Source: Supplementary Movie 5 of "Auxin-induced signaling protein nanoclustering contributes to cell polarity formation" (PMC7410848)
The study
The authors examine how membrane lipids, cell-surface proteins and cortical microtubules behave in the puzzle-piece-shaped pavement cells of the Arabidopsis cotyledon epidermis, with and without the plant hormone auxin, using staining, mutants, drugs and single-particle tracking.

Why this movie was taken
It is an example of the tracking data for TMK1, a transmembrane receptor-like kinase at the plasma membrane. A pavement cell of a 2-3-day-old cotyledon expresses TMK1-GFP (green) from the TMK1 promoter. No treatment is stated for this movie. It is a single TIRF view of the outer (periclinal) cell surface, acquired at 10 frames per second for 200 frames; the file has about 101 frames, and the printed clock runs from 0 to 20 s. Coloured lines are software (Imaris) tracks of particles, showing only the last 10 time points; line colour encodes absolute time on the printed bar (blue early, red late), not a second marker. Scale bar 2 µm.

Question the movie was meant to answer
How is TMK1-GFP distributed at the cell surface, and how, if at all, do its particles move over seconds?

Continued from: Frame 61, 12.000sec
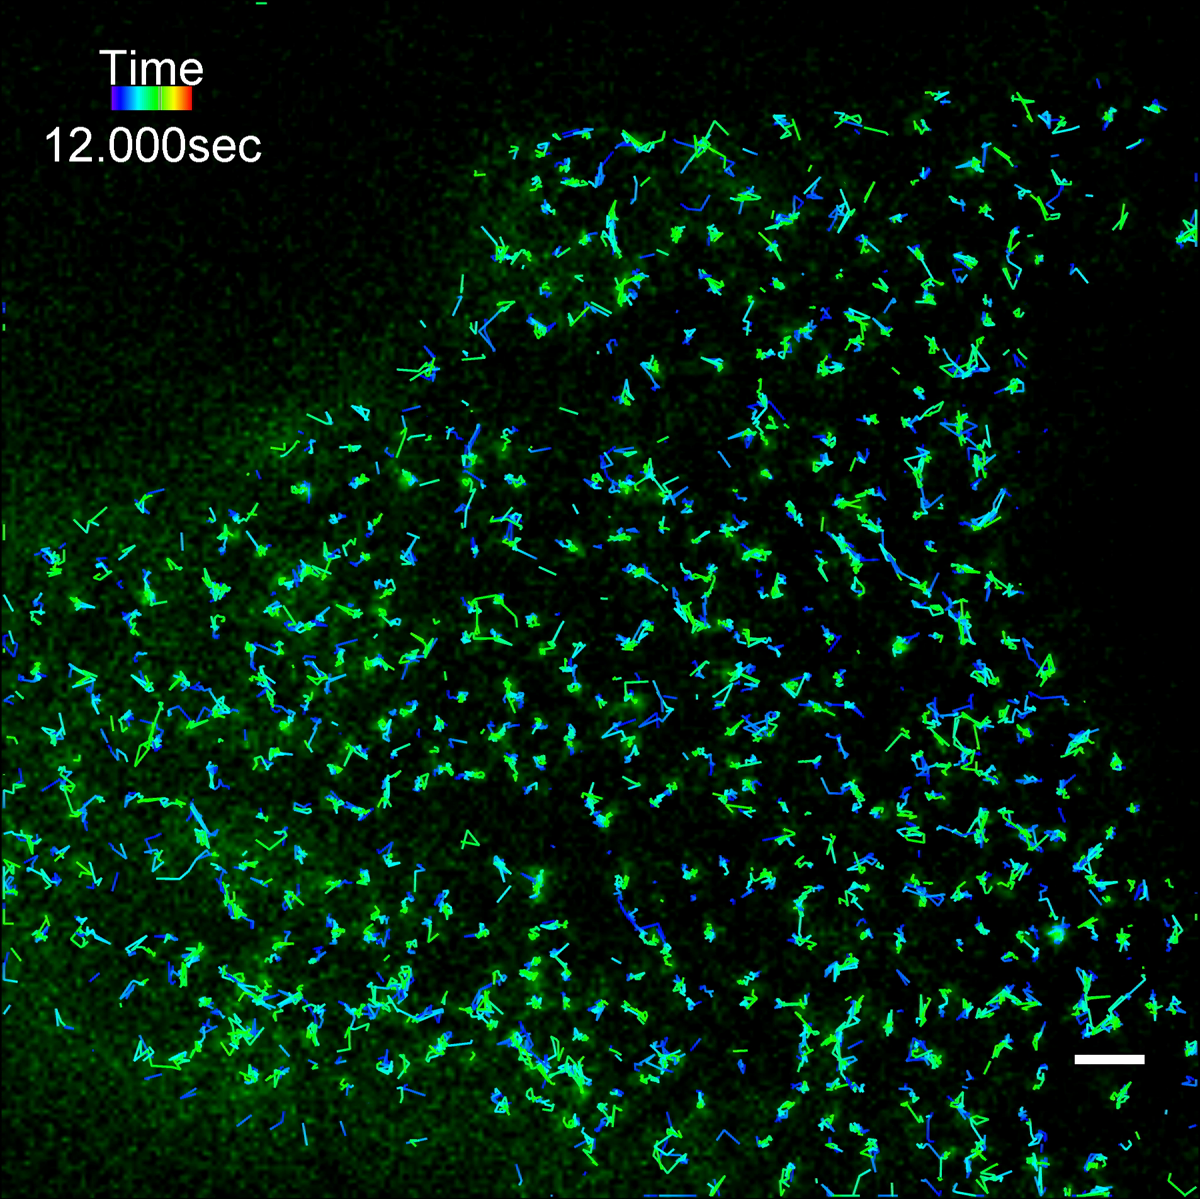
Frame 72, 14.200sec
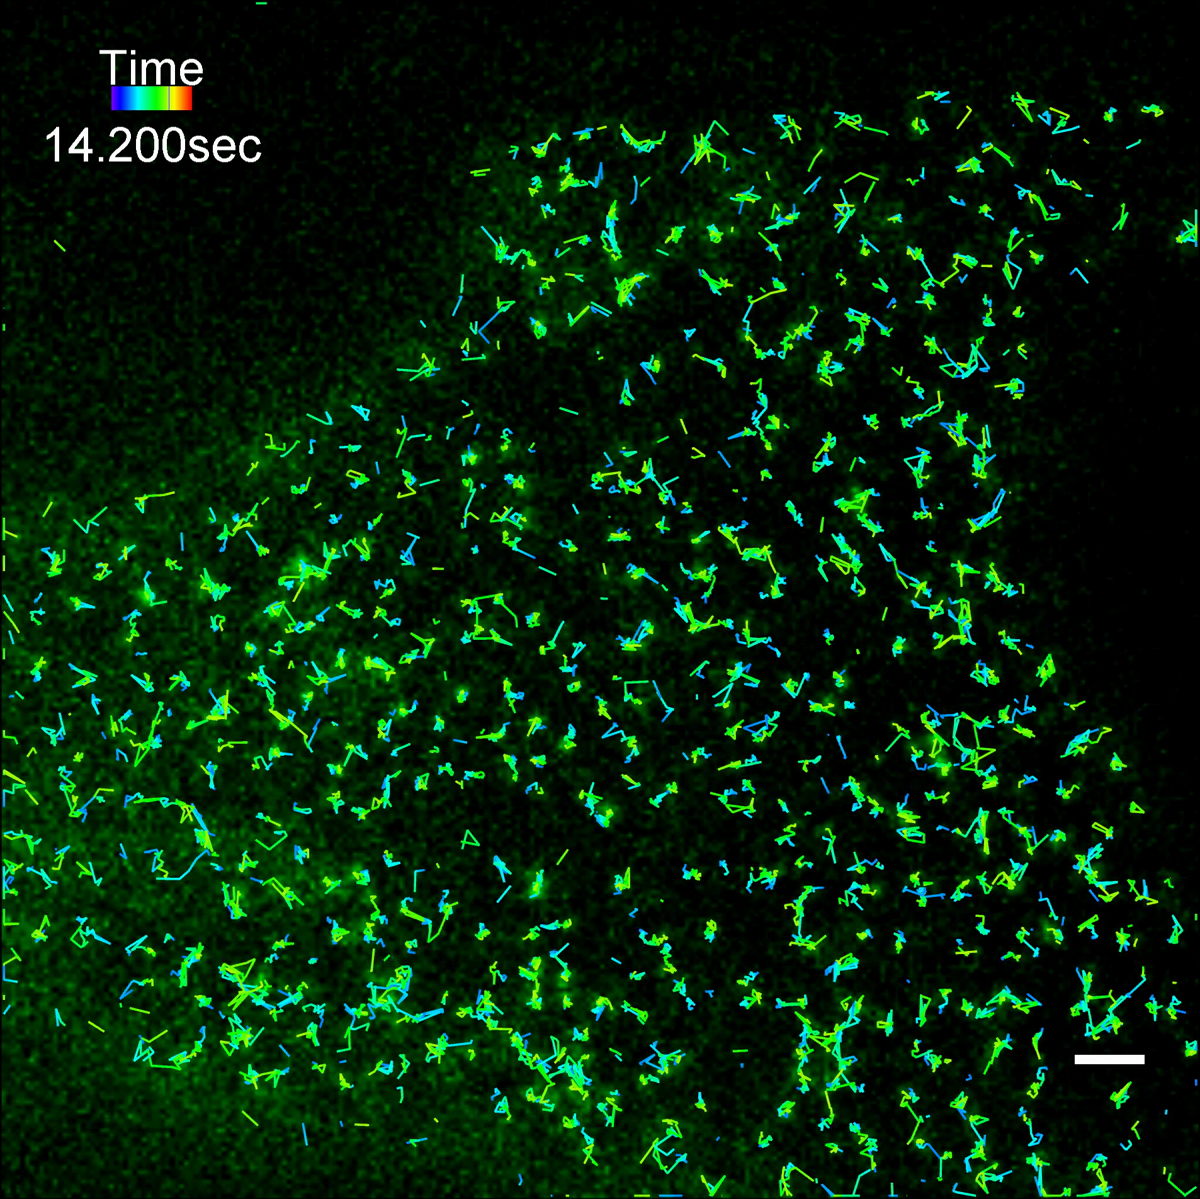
The cell continues to renew TMK1 within its established small territories, and the loss of older paths now helps separate reused sites from single passages. Most newest segments still fold over or beside earlier ones. In the lower middle of the cell, however, a dark chain of segments about 2 µm long has vanished from the display with no new track along its middle, while compact new segments mark its two ends. Receptors there were probably held at the ends rather than travelling a lasting route between them.

The persistent foci in the lower middle remain. The one near the right margin brightens around 13 s and, though weaker, still stands out at 14.2 s, so it too has been held or refilled. By contrast, an irregular patch near the cell's centre, lit again as late as 13.6 s, has faded by 14.2 s. A patch in the left part of the cell brightens again by 14.2 s, within its usual flicker; the field as a whole also recovered brightness at about 12.6 s, inside and outside the cell, so that rise is not receptor arriving.

A new arc of 1–2 µm in the upper part and a bent path of about 1 µm at lower left show that wider excursions continue. A short track outside the bright cell surface warns that some isolated lines are probably false detections.

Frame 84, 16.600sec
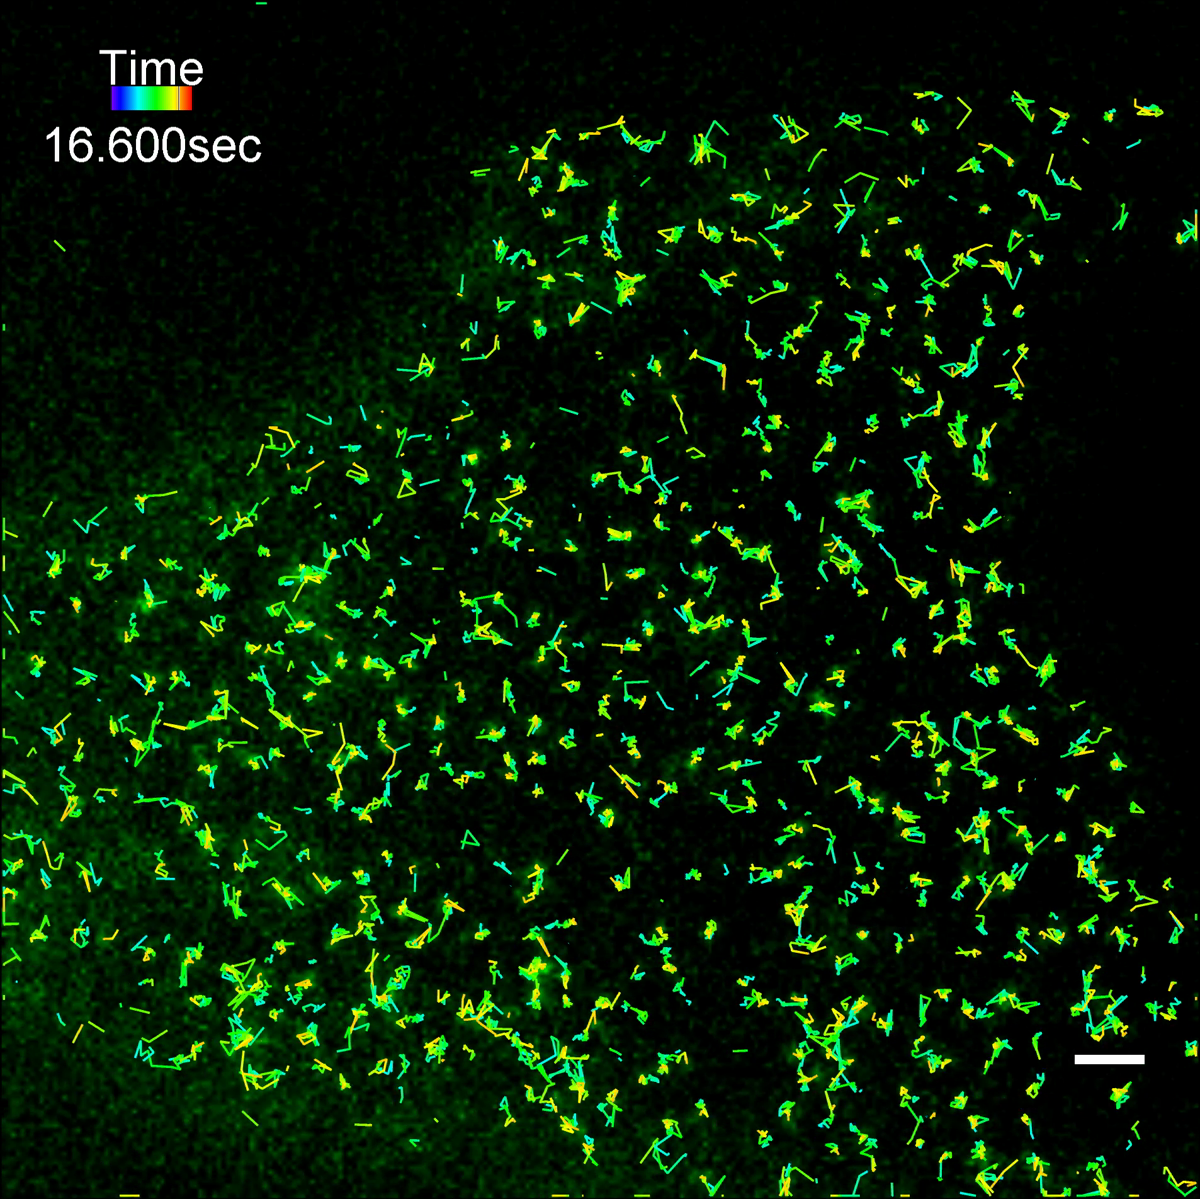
The cell still holds most TMK1 in small territories, while a few particles range further without opening shared routes. In the left part of the cell, two neighbouring bent paths of roughly 1.5–2 µm gain new segments, the first by about 15.4 s and the second by 16.6 s. Their closeness could reflect a local gap in confinement, but linking between adjacent foci remains possible. Farther left, the lower hook of an older curved path drops out unretraced, whereas compact new segments gather near its other end, again suggesting passage followed by local holding.

Along the lower edge, by contrast, the track chain is refreshed by short, folded segments rather than one continuous run. This favours a row of neighbouring confining sites over transport along a barrier.

The lower-middle foci are still detected. A focus right of the cell's centre brightens at 16.0–16.4 s in the same place where one was bright near 3.6, 5 and 8 s, which is direct fluorescence evidence, independent of the tracks, that a site can light up repeatedly. The left side looks dimmer at 16.6 s, but so does the region beyond the cell, while most foci keep their contrast; this is a change in diffuse background, not receptor internalisation.

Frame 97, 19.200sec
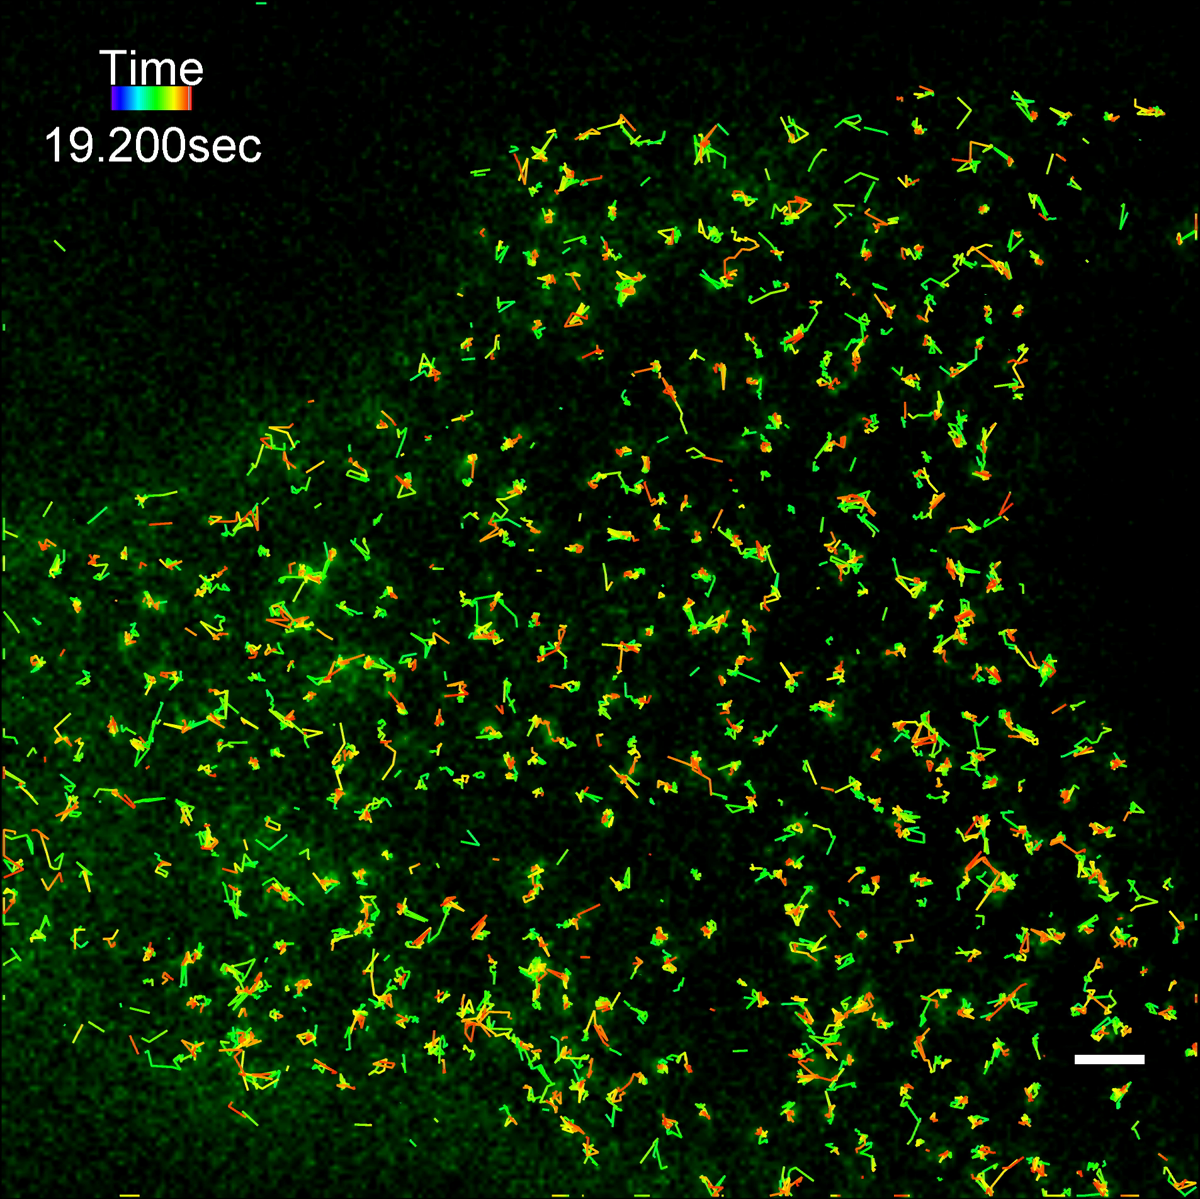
The cell nears the end of the recording with TMK1 distributed broadly as before and renewed locally in small territories. About three-quarters of the track clusters carry segments from the last two seconds, most of them over older ones, with no drift or gathering at one side. In the left part of the cell, one of the two neighbouring bent paths gains mainly short segments at its lower end and the other is not retraced, which weakens the idea of a local gap in confinement.

Not every site is kept. The cluster in the upper part of the cell, which had flickered back repeatedly, stays dark from about 17.4 s, and foci in that part have lost more contrast than elsewhere. Bleaching, dispersal or membrane moving out of the TIRF layer could each explain this.

Wider excursions persist: above the cell's centre a bent path lengthens to about 2 µm by 18.4 s, while a new bent path of over 1 µm forms near the centre between 17.6 and 18.2 s. Beside the first, an older diagonal path has dropped out, leaving compact new segments near its lower end, again consistent with passage then holding.

The left-side haze has not clearly dimmed further, giving no support for receptor internalisation there. Together, the movie favours mostly confined diffusion with occasional escape; what confines TMK1 remains unseen.

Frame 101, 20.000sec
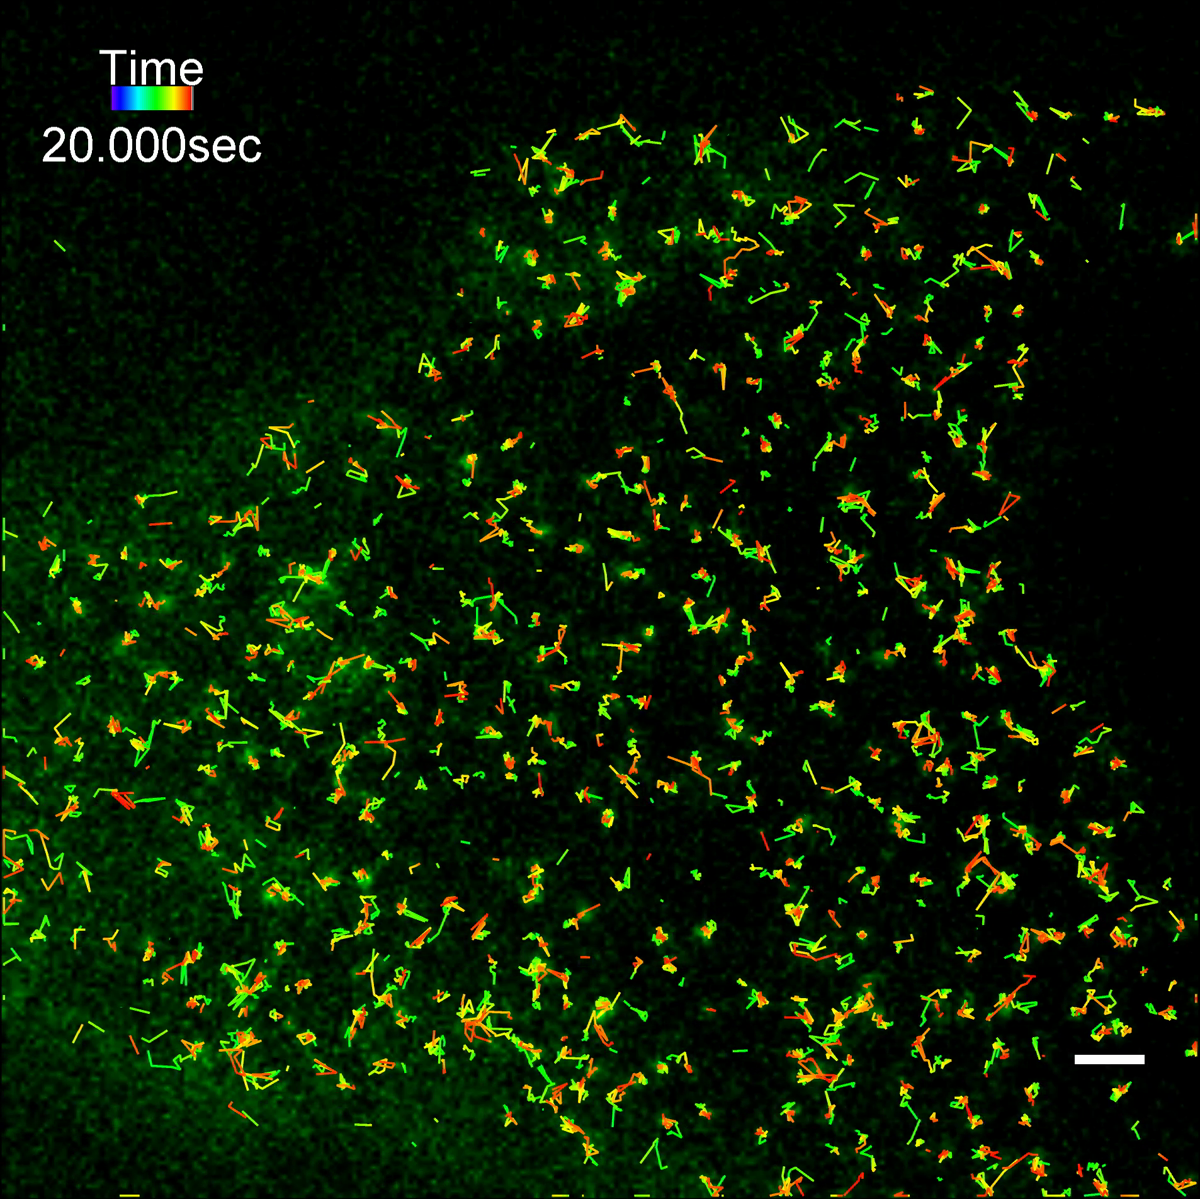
The cell keeps its broad surface TMK1 pattern to the end, and the last 0.8 s brings local renewal rather than any new distribution. Most of the newest segments fold into existing compact clusters. At the far left, a particle that had a path of about 1 µm now zigzags within roughly half a micrometre at one end of it. The receptor has probably been caught in a small territory, although tracking that alternates between two neighbouring foci would look similar.

Right of centre, the site that lit up near 3.6, 5, 8 and 16 s is bright again, staying so through 19.8 s and then fading within one frame, by 20.0 s. Recurrence at one place favours a site that regains receptors, or membrane there moving in and out of the TIRF layer, over a single passing vesicle; bleaching alone would not explain the rises. No new track segment marks this flash, so the tracks miss some real foci. In the left part of the cell, a new line of about 1.2 µm, built from several steps, crosses an older bent path without following it, so shared routes remain unsupported. Without a cytoskeletal, lipid or wall marker, the movie cannot identify what holds the receptor.

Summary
The pavement cell displays TMK1, a receptor-like kinase linked in other work to auxin and ROP GTPase signalling (PMC4170102), as separate foci and hazier patches across its outer membrane (0 s). Once tracks appear, most particles make compact, folded movements of a few tenths of a micrometre, while a minority cover about 1–2 µm in varied directions (2.2–4.8 s). Individual foci brighten and fade throughout, but the broad pattern neither drifts nor gathers at one side. By 12 s the earliest paths have left the display, which holds about 10 s of history, yet new segments occupy many of the same places, so some sites probably outlast their occupants. Fine detail is still slowly lost: half of the focus-pattern match seen between successive frames is gone by about 5 s, and a cluster in the upper part of the cell stays dark from about 17.4 s. Wider excursions continue to 20 s, and some seem to end in local holding.

This suggests mostly confined diffusion with occasional escape, which would favour repeated encounters with nearby partners. Mean fluorescence falls by about 45% by 20 s. Much of this is probably bleaching, and abrupt dips in diffuse signal affect the field beyond the cell too, so the dimming does not show receptor removal. Lipid order, the wall or the cortical cytoskeleton could confine TMK1, as the wall and cytoskeleton do for other Arabidopsis membrane proteins (PMC6601011), but none is labelled.

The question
The movie answers partly. It shows clearly that TMK1-GFP is unevenly distributed: the 0 s frame, free of tracks, shows foci of differing brightness and irregular patches. It also supports a mixed population in motion. The tracks at 4.8, 12.0, 16.6 and 20.0 s are mostly compact, with a minority reaching 1–2 µm and no consistent common direction. In companion movies of other cells, the focus pattern lasts longer for flotillin1 and is lost faster for ROP6, placing TMK1 between them, though label brightness differs.

It does not give diffusion coefficients, dwell times or the number of receptors per focus. Localisation error, linking between crowded foci and movement through the TIRF layer all blur the tracks. No step exceeds about 0.65 µm in 0.2 s, so linking probably excludes fast receptors and biases the tracks toward confinement. With one untreated cell, it cannot show what auxin does or what confines the receptor.

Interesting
First, some sites appear to be reused. From 12 s on, 56–60% of the newest track lies within 0.2 µm of track drawn 8 s earlier, against 24–29% by chance, and one site right of centre lights up near 3.6, 5, 8, 16 and 19 s. Lasting nanodomains might recapture receptors. I am confident of the overlap, less of its cause, since one slow particle tracked for seconds would also give it. Bleaching single foci and timing recovery would test this.

Second, some longer paths seem to end in holding, as at the far left by 20.0 s, where a particle zigzags at one end of its earlier path. This could be hopping between confining sites. Confidence is low to moderate because linking errors can mimic it; sparse photoactivatable labelling with faster imaging would help.

Third, compact tracks form a chain near the lower edge from 6.8 s, refreshed locally at 16.6 s. Confining sites might line up along a cortical structure. Confidence is low, since chance or mislinking could produce it. Imaging TMK1 with a microtubule marker, before and after oryzalin, would test alignment.

